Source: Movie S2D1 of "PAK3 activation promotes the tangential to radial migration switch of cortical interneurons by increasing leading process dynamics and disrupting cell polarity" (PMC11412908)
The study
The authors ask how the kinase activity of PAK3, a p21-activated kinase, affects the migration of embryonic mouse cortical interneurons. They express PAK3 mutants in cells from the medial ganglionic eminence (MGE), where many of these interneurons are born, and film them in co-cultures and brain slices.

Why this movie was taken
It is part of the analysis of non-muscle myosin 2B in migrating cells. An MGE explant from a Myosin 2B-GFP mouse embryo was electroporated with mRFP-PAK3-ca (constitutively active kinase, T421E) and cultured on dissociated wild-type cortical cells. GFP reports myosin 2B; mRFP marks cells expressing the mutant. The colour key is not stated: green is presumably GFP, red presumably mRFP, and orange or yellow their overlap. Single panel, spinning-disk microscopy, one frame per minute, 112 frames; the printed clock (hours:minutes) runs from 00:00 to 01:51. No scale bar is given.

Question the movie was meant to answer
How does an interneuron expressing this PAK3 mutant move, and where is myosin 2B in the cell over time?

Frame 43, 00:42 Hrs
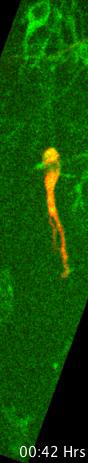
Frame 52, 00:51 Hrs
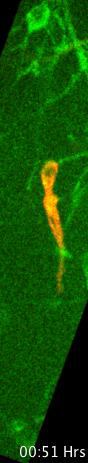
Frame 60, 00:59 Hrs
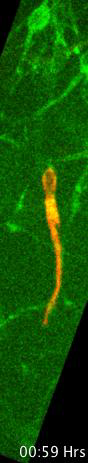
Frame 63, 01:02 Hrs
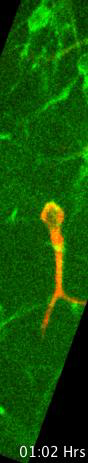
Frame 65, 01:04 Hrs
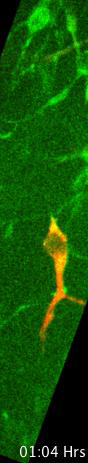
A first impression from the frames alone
A myosin 2B-rich collar may hold the nucleus back rather than pull it. Seen: as the neck forms, GFP is relatively rich along one flank of the soma front (about 00:44), then the other flank and a spot in the neck (00:47), then both flanks as a V at the front of the dim, probably nuclear, region (00:50). By about 00:57 the neck looks less GFP-rich while the swelling beyond stays rich. The dim region enters the neck at 00:58-00:59 and has jumped by 01:00. Inference: cortical myosin narrows the neck like a contractile ring, and its weakening releases the nucleus. This would explain why abundant front myosin accompanied a long pause. The notes treated front myosin only as a possible puller. Thick tapering cytoplasm could mimic the V, and this is one step.

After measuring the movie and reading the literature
Myosin V before nucleus; neck brake not shown
During one step of one migrating interneuron, myosin 2B forms a V along both sides of the cell just ahead of the paused nucleus, but the narrow neck is not its richest part and gives no consistent sign of weakening before the nucleus passes, so a myosin ring holding the nucleus back is not supported.

The deciding tests cannot be run on these movies: they have no nuclear marker, 3D stack, tension readout or local inhibition. What follows is one step of one PAK3-ca cell, with a few comparison steps.

Migrating interneurons move their nucleus in jumps: a swelling forms ahead, the nucleus waits, then passes the narrow stretch between. The first reader proposed that myosin 2B at that junction holds the nucleus until it weakens.

The V is real. In 10 of 11 frames (48-58) GFP is richer along the flanks than the middle of the tapering front, beyond the red pattern; frame 50 is the exception. Averaged over frames 55-57 the flanks measure about 104 and 85 against 44. Red saturation and the dim nucleus may exaggerate this.

The collar is not confirmed. The neck is dimmer than the swelling in 17 of 17 frames and shows one central peak, not two edges. The early one-flank stage overlaps a crossing GFP neurite.

The release fails as a timed trigger. Neck GFP drops from 75 to 56 before entry, but was 54 in frames 44-53 while the nucleus was equally held. It has no trend relative to the swelling, and neck width is unrelated to it. The later fall is in both colours as the dim region enters. Two of two later clear necks in this cell show no fall, nor do two kinase-dead holds cleanly.

Some results go the other way. Control neck GFP, not normalised, falls before entry. Later necks of this cell, and kinase-dead necks, are not poorer than the swelling once divided by red. So a poor neck is a feature of this step, not a rule.

Nor does this movie prove the usual alternative. Strong rear GFP accompanies 3 of 6 forward episodes here and tends to follow movement by one to three minutes; in the kinase-dead cell it accompanies 3 of 7. That rear contraction drives these nuclei is published, not shown here.

The source paper already reports myosin at swelling, rear and front, with more front signal in PAK3-ca cells, and suggests that myosin around swelling and nucleus may prevent movement in kinase-dead cells. Its Fig. S2D1, from this movie, could not be opened. Five topic searches found no neck-ring brake.

Verdict: V seen; collar and weakening not; mechanism untested. Most likely ordinary front and swelling myosin.

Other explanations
1. Neck ring as a brake released by myosin loss (about 10%). For: neck GFP 75 in frames 54-56, 56 in 57-59; widening after 57; control neck GFP falls before entry (1 of 1 step, un-normalised). Against: same low GFP in frames 44-53 without release; no two-edged signal; width and GFP unrelated; no fall at 2 of 2 later clear necks of this cell (frames 72-79, 82-85) and none clean in 2 kd holds. A ring narrower than the optical limit is not excluded.

2. Front V myosin pulls the nucleus (about 10%). For: it lies directly ahead of the dim region; proximal contraction is described in granule cells; rear GFP does not lead movement here. Against: V present about ten minutes without advance.

3. Thickness or cytosol effect without real V (about 12%). For: red saturation, dim nucleus, frame 50. Against: flank G/R about 0.45 against 0.24 at centre. Stronger nuclear exclusion of GFP than mRFP could give part of this.

4. Passive or external constriction (about 8% alone; may coexist). The neck stays at y189-193 for frames 48-60, near crossing processes. Untested.

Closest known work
Nearest opened: PMC11412908 (source). Same movie; front and swelling myosin described and plotted; a holding role suggested for PAK3-kd. Left as new: only the V shape in 1 step and the negative neck measurements.

PMC7490296 (review, opened at passages): rear actomyosin squeezes the MGE nucleus; front accumulation as possible puller in granule cells. No brake in the passages read.

PMC4289176 (opened at passages): myosin-dependent, actin-rich proximal leading process in granule cells. Traction and organelle positioning, not a ring.

PMC5847171 (opened at passages): CCP1/MLCK control of interneuron pausing via actomyosin; names nuclear rear and swelling, not a neck.

PMC11790904 (opened at passages): tension and calcium activate rear myosin II in olfactory interneurons.

PMC10538647 (review, opened at passages): interneuron two-step cycle; no neck brake in passages read.

PMC6634617 (Martini and Valdeolmillos 2010): not openable; known here only through PMC7490296 and PMC11790904.

PMC5331215: abstract opening only; drebrin and actin in the proximal leading process.

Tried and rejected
- Neck GFP as timed trigger: levels in frames 57-59 match 44-53.
- Two bright edges at the narrowest rows: not found, though the same profiles detect the V. At 5-10 px width a ring could be unresolved.
- Later necks of this cell: frames 72-79 G/R 0.22-0.29, no fall before the move at 77-78; frames 82-85 no fall.
- My own earlier view that rear GFP drives each jump: a check did not show rear signal leading in PAK3-ca, so I withdrew it as evidence.
- My own earlier view that thin kd necks are myosin-poor: true for absolute GFP, not for G/R.
- Tracking faults: frames 8-44 crowded; kd tracker slips at 57 and 68; soma tracker slips at ca frame 57, so its 56-to-57 'jump' is not an event; kd rear values are noisy. A check stopped with an error after frame 62, and its later cone and nuclear-front columns are not used for timing.
- Green background steady at 82-88, no repeated or spliced frame evident.
- Control profile takes the brightest column per row, a rough measure.
- Fig. S2 image: could not be opened.

